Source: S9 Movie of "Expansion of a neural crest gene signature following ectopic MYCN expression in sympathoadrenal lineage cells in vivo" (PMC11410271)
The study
The authors express human MYCN, a gene linked to neuroblastoma, in sympathoadrenal cells (neural crest-derived precursors of sympathetic neurons) of zebrafish larvae, and test how it affects their number, gene expression and differentiation.

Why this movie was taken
It is part of live confocal imaging of the developing superior cervical ganglion (SCG), the first-formed sympathetic ganglion. The larva is dbh:EGFP-MYCN crossed with sox10:mRFP, a membrane reporter of the neural crest gene sox10; dbh:EGFP larvae are the controls. This file shows only the EGFP channel (green: cells making EGFP-tagged MYCN); mRFP is in companion movies. Single panel, cropped from a larger view, with the SCG kept centred; the methods give a 60 µm cube for such crops. Anaesthetised larva in agarose, 28°C, 20x objective. From about 70 to 118 hours post fertilization; the clock runs from 0 to 47 h 13 min over 74 frames (about 39 min apart if evenly spaced). No scale bar or axis labels in the frames shown.

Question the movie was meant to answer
Where are the EGFP-MYCN cells of the SCG over these two days, as a reference for asking whether and when they show sox10 reporter signal?

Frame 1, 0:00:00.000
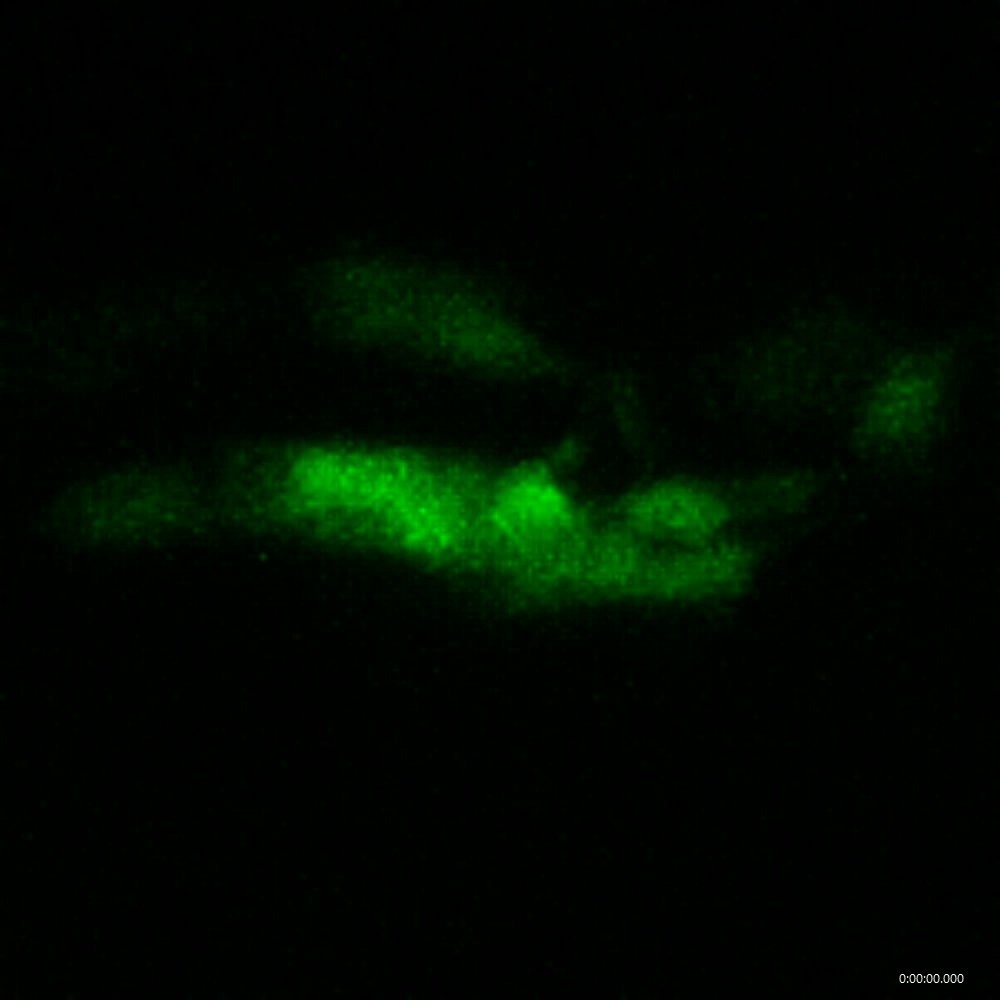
The superior cervical ganglion forms from neural crest cells that migrate ventrally, gather near the dorsal aorta and become noradrenergic sympathetic neurons. Such cells normally lose the crest and progenitor factor sox10 as they differentiate, and switch on dbh, which encodes the enzyme that turns dopamine into noradrenaline. Here the dbh promoter also drives EGFP-tagged human MYCN, a transcription factor that promotes growth and proliferation and, in excess, can hold sympathoadrenal cells back from maturing. The EGFP signal therefore marks cells that have activated dbh and carry the oncoprotein. The companion channel can then test whether these cells have sox10 reporter signal, and when.

At about 70 hours post fertilization, the ganglion is already an elongated, closely packed strand of dbh-active cells, with weaker cells running alongside it and others set apart near one end. EGFP-MYCN differs between cells, strongest in a few mid-strand, which probably reflects differing promoter activity or protein accumulation, although depth in the tissue also affects brightness. MYCN normally works in the nucleus, but the cell borders are too blurred to separate nucleus from cytoplasm or count cells reliably. One bright cell bears a short spur, possibly a process or an overlapping neighbour. A single frame cannot show division, migration or sox10 status.

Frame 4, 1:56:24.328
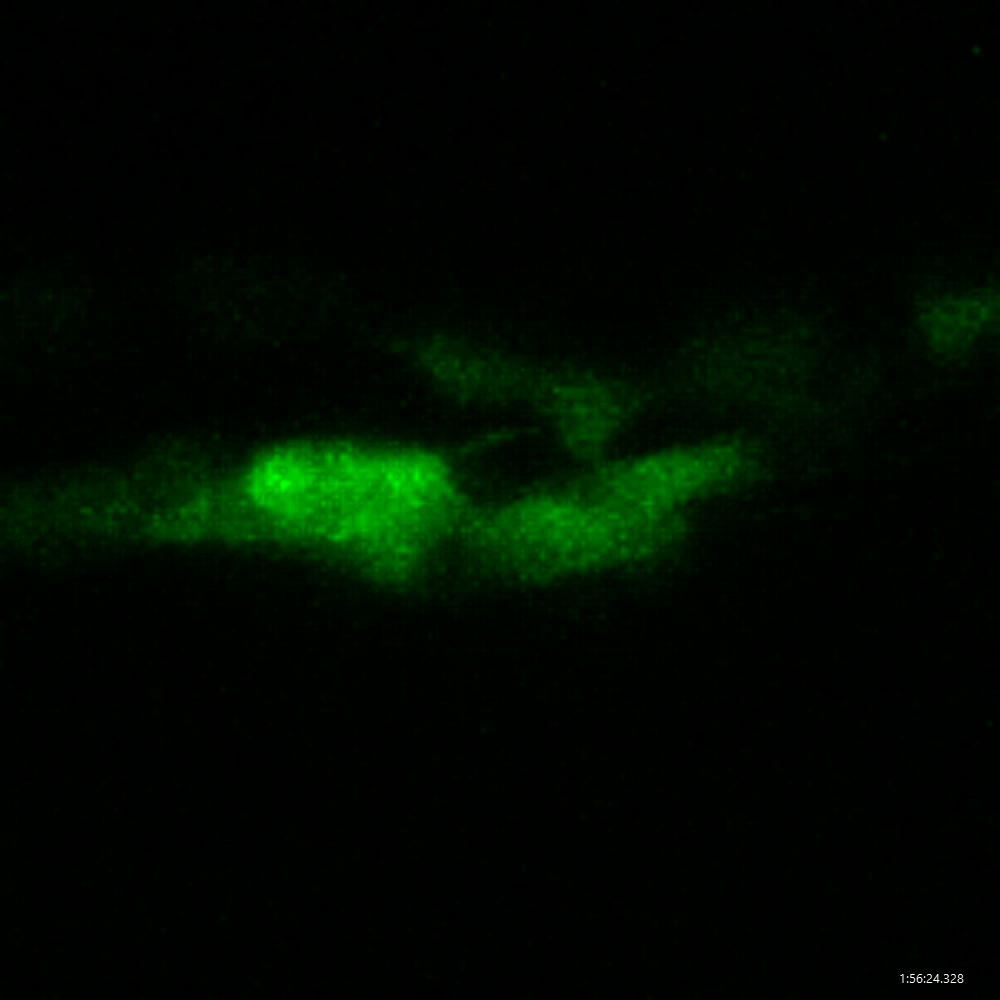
The ganglion's dbh-active cells are still mobile, rearranging against one another within two hours rather than sitting as a fixed strand. The strongest EGFP-MYCN cells have drawn into a compact block, and the rounded cell that bore the spur can no longer be told apart from it. By the end only a dim bridge joins this block to the weaker cells farther along, which now tilt toward the flanking row. That row has bent progressively toward the strand, ending in a wedge-shaped portion almost touching it. Cell crawling and shape change, perhaps through shifting adhesion between neighbours, probably explain this better than growth, although movement through the focal plane could also contribute to the gap.

A thin process now projects from the block toward the wedge. Immature sympathetic cells commonly extend such protrusions, but one frame cannot separate an early neurite from a transient exploratory one. No division is discernible, so the rearrangement says nothing yet about MYCN-driven proliferation.

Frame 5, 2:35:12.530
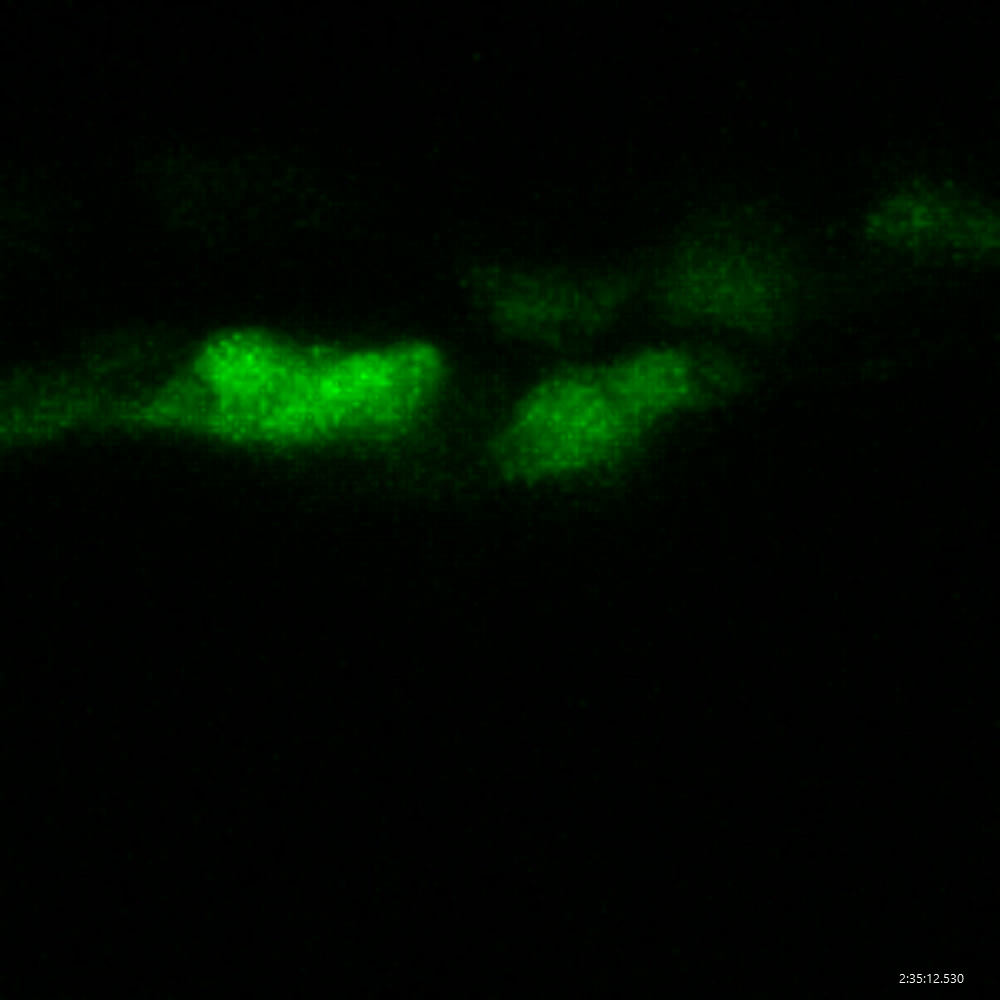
The ganglion's dbh-active cells keep reshaping, and the strongest EGFP-MYCN cells now look separate from the weaker group. The dim bridge between them has almost vanished, the block has lost its lower bulge, and the weaker cells have shortened into a plump body with a smaller lobe. Such rounding and retraction over about 39 minutes would fit cells pulling in protrusions and loosening contacts, though a connection could persist at another depth. The ganglion's shared displacement is probably movement of the larva or crop, not migration.

The thin process is no longer visible, which weakens the early-neurite reading and favours a transient protrusion, unless it left the focal plane. The flanking row has likewise lost its distinct wedge, so its approach to the strand did not develop into a clear junction. A neighbouring diffuse cell is more distinct, probably from a focus change rather than newly activated dbh. The block's two brighter lobes could be adjoining cells; they do not establish division.

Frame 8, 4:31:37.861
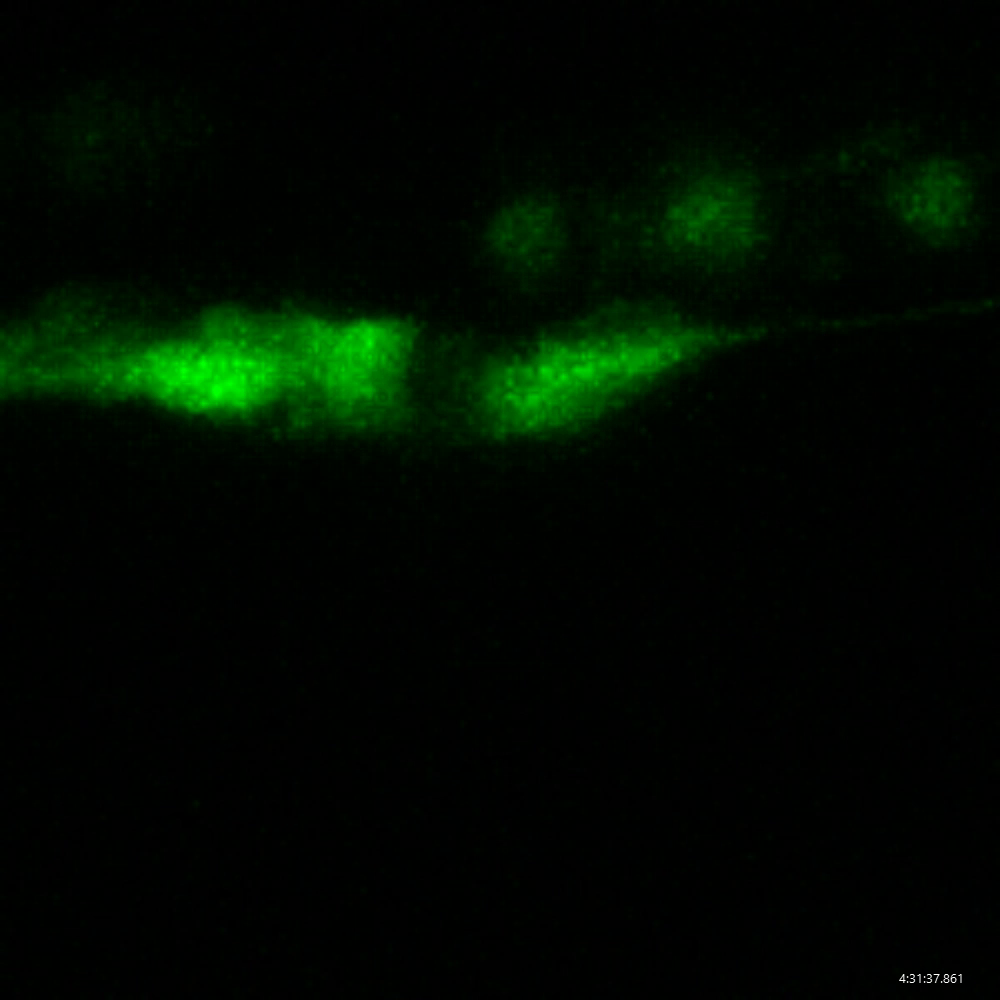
A cell in the weaker group now looks polarised, with a thin, nearly straight process running from its tapered end away from the bright block and beyond the crop. A detached stretch of fibre lies in line with this cell at 3:14, and the link is clear by 3:52 and persists at 4:31, while the plump body becomes a spindle. This persistence makes an early axon plausible, so expressing MYCN would not by itself prevent neurite outgrowth. An existing process coming into focus, or a migratory leading process, remains possible. EGFP in so fine a fibre suggests that some of the tagged protein, or EGFP cleaved from it, lies outside the nucleus.

The flanking cells have resolved into three separate, rounded bodies farther from the strand, so their earlier approach did not last. Inside the block, two bright, rounded lobes stand out at 3:14, then blur as the brightest signal shifts toward the end away from the fibre, probably as cells slide past each other. No division is evident.

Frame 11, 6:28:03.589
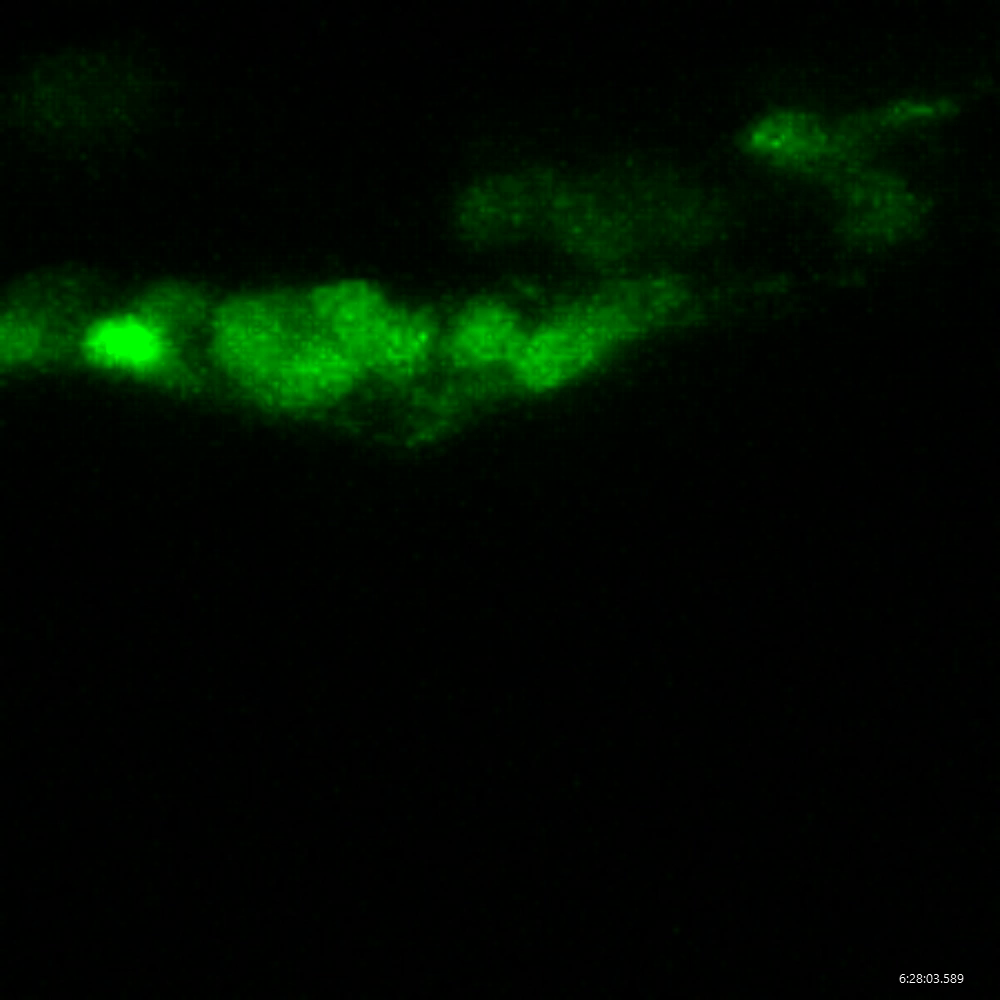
The strand's dbh-active cells are closing ranks again while one of them condenses. The gap beside the spindle cell narrows to a thin cleft as the neighbouring cluster broadens into several lobes, and a dim cell now spans its underside. Faint signal already lay in that gap, so the two groups were probably never fully separate, only linked by weakly expressing cells.

The strongest EGFP-MYCN signal tightens from a broad patch into a small, rounded, intensely bright body, set off from the cluster by a dark cleft. Mitotic rounding or apoptotic shrinkage could do this, and excess MYCN can promote either; a shift in focus remains possible. No daughters or fragments are visible.

The long fibre fades to broken traces, weakening the case for a stable axon unless it left focus. A fine process below the block appears only at 5:10. Among the flanking cells, an elongated cell with an outward process becomes distinct, suggesting active protrusion or migration, while its neighbours blur.

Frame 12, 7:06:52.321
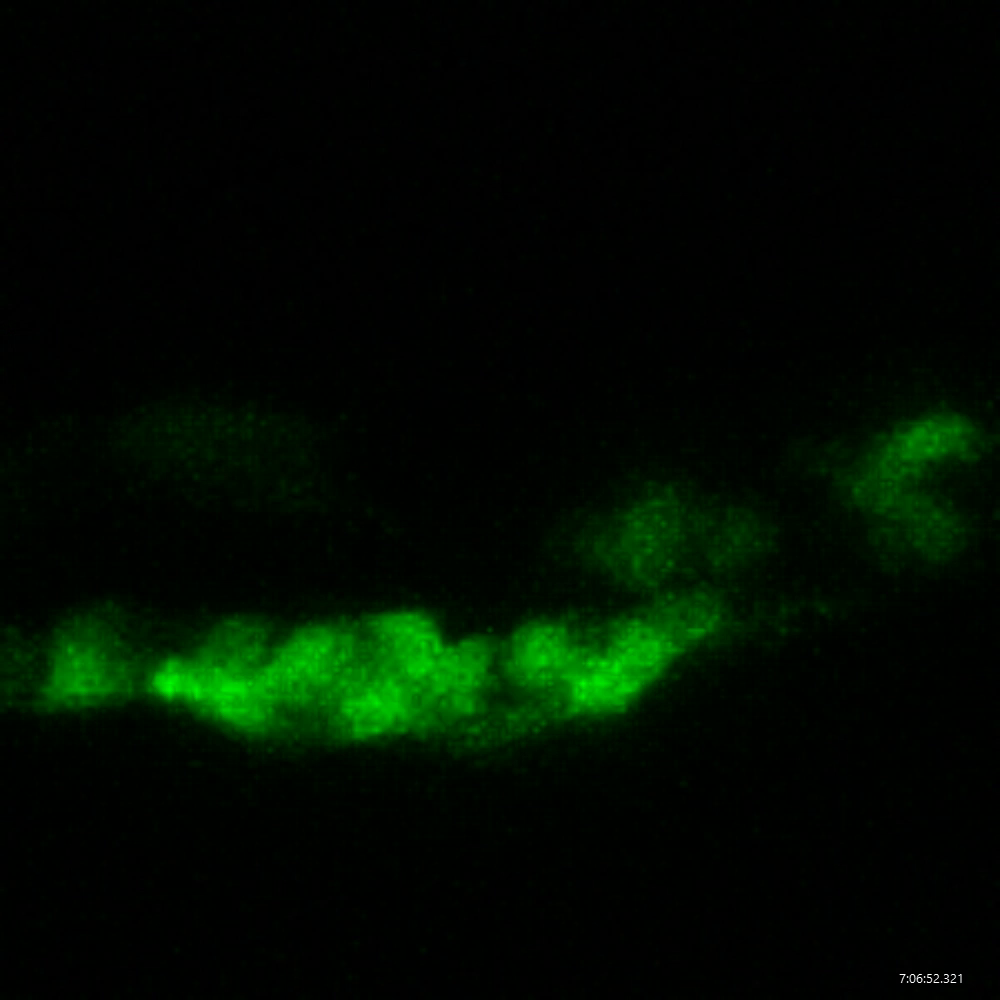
The intensely bright, condensed cell has relaxed back into the strand. Its EGFP-MYCN signal is now a tapered point running into a broader lobe, and the dark cleft that separated it from the cluster has closed. This weakens the apoptosis reading, since a dying cell would more likely stay shrunken or fragment. Brief rounding and respreading within about 39 minutes could fit a passage through mitosis, but two daughters cannot be identified; a change of shape or focal depth would look similar.

The cluster now resolves into several distinct lobes of more similar brightness, probably packed cells adjusting their contacts, whereas the cleft beside the spindle-shaped group persists. Only faint traces of the long fibre remain.

Among the flanking cells, the elongated cell's outward process has become shorter and thicker, and with its neighbour it forms a C-shaped pair, which suggests continued shape change rather than directed migration. The large displacement shared by all cells is movement of the larva or crop.

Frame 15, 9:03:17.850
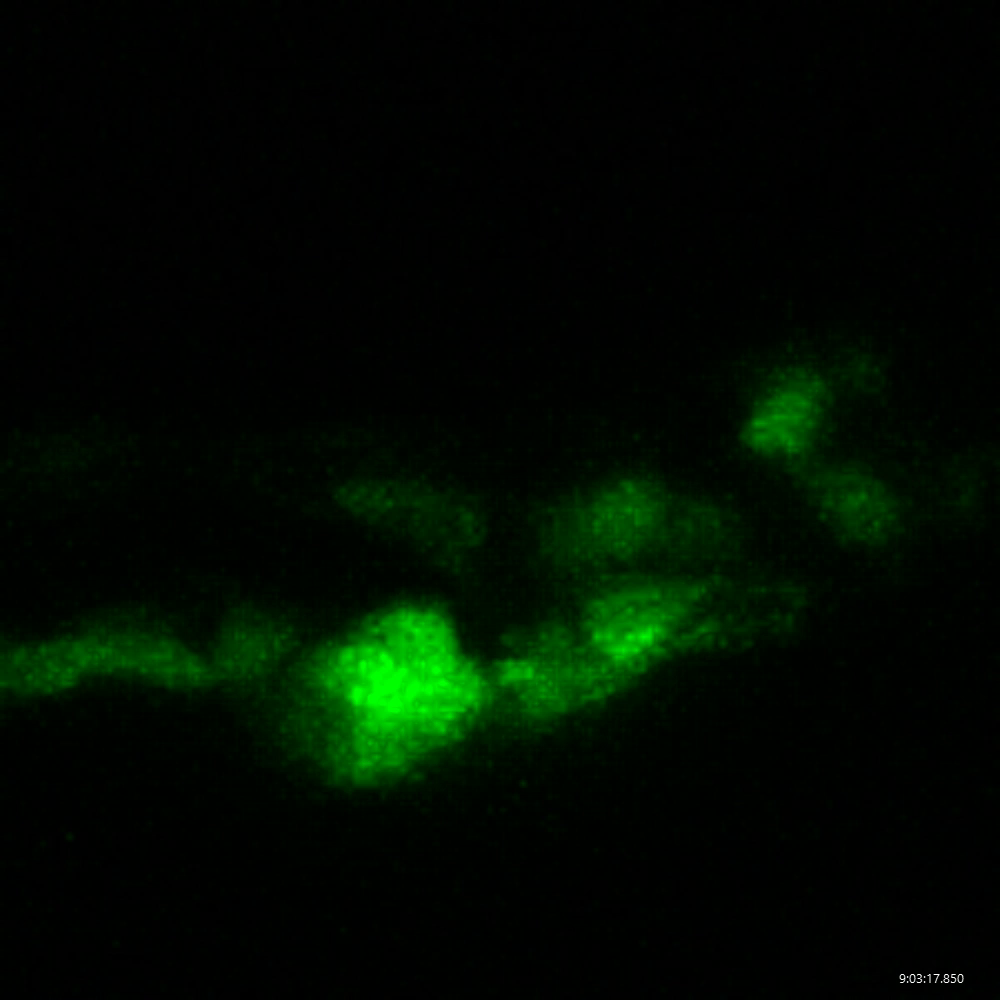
The ganglion's core is compacting while a cell from outside moves toward it. By 7:45 the several lobes have merged into a dense oval of strong EGFP-MYCN signal, which then tilts and shortens along the strand until at 9:03 it is a tight clump bulging across it. Stronger cell-cell adhesion could drive this; in other vertebrates, cadherins help sympathetic precursors aggregate. The brighter centre may reflect cells stacking in depth as much as more protein, so it is not evidence of proliferation.

A dim cell lying beside the strand, on the flanking row's side, approaches from about 28 to 15 µm from the core's centre over these two hours. It shows a brighter tip toward the ganglion at 7:45 and at 9:03 is a narrow, tilted body near the gap between the core and the nearest flanking cells. This steady approach fits migration into the ganglion, although sharper focus makes the cell easier to see.

The formerly condensed cell's lobe dims and blurs into the core's edge without resolving into daughters, leaving mitosis unsupported. Beyond it, a rounded cell lengthens into a ribbon along the strand. The spindle group meets the core at a narrow junction, then separates into two bodies with frayed extensions. Among the flanking cells, the C-shaped pair passes through a branched shape at 7:45 and parts into two bodies, so their contact was temporary.

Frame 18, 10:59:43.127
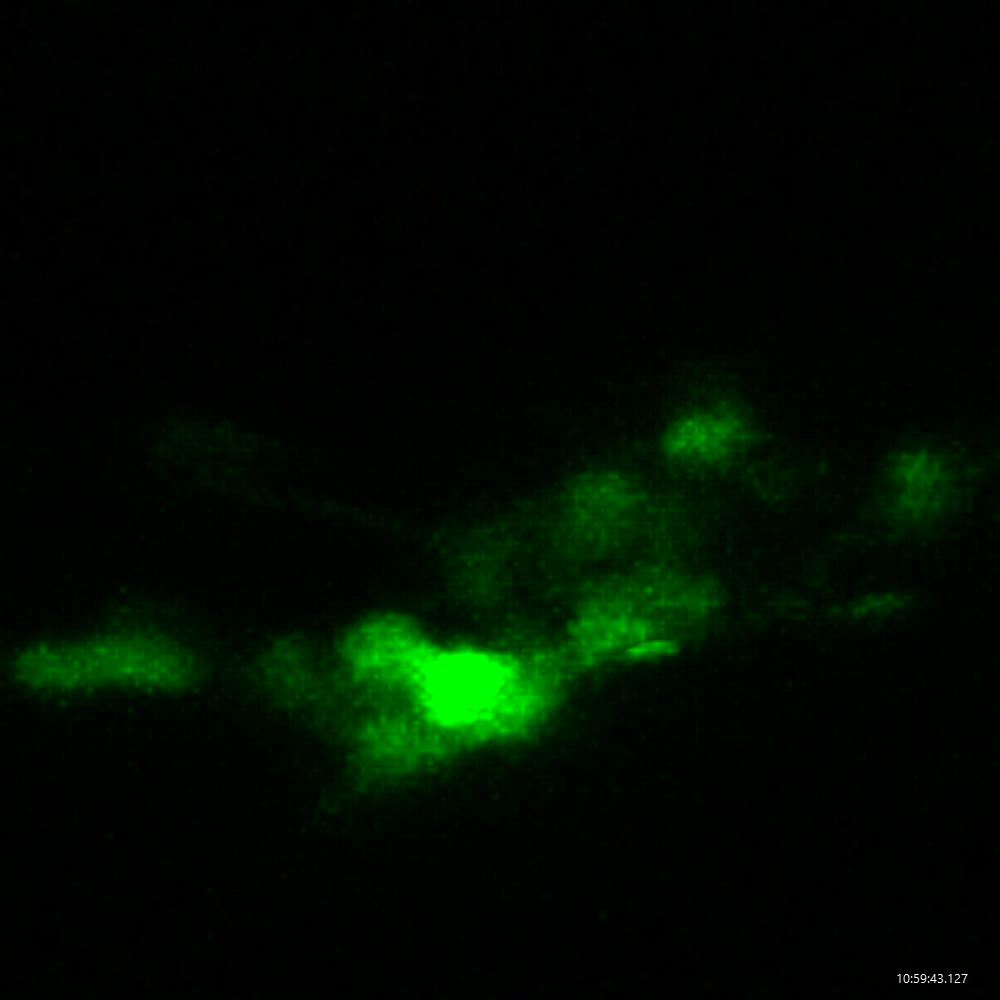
The ganglion is taking in outlying cells while its core opens into unequal neighbours. The dim cell that was approaching swings across the gap at 9:42 and by 10:59 lies against the weaker cells. The nearest flanking cells have also lost their dark gap from the strand, so strand cells, flanking cells and newcomer now form one weaker group beside the core. Convergence by migration is the simplest reading, although overlap in depth could close part of the gap. A second dim cell farther out points a long, thin process toward the same group.

In the core, one compact cell, or a few overlapping ones, carries by far the strongest EGFP-MYCN signal, with dimmer lobes around it. The signal already saturates at 9:42 and peaks at 10:20, so it could reflect protein accumulation, rounding or overlap in depth. No daughters are visible.

Thin processes leave the core at 9:42 and by 10:20 form a taut bundle beneath the weaker cells. At 10:59 only a short streak remains, with another fibre segment beyond the group roughly in line. This revives the early-axon reading and suggests that the long fibre credited to the spindle cell may come from a core cell, running in and out of focus.

The ribbon-like cell shortens into a rod, apparently pulling back from the core. Two compact flanking bodies lie much farther apart, though the outer one may be a different, previously dim cell.

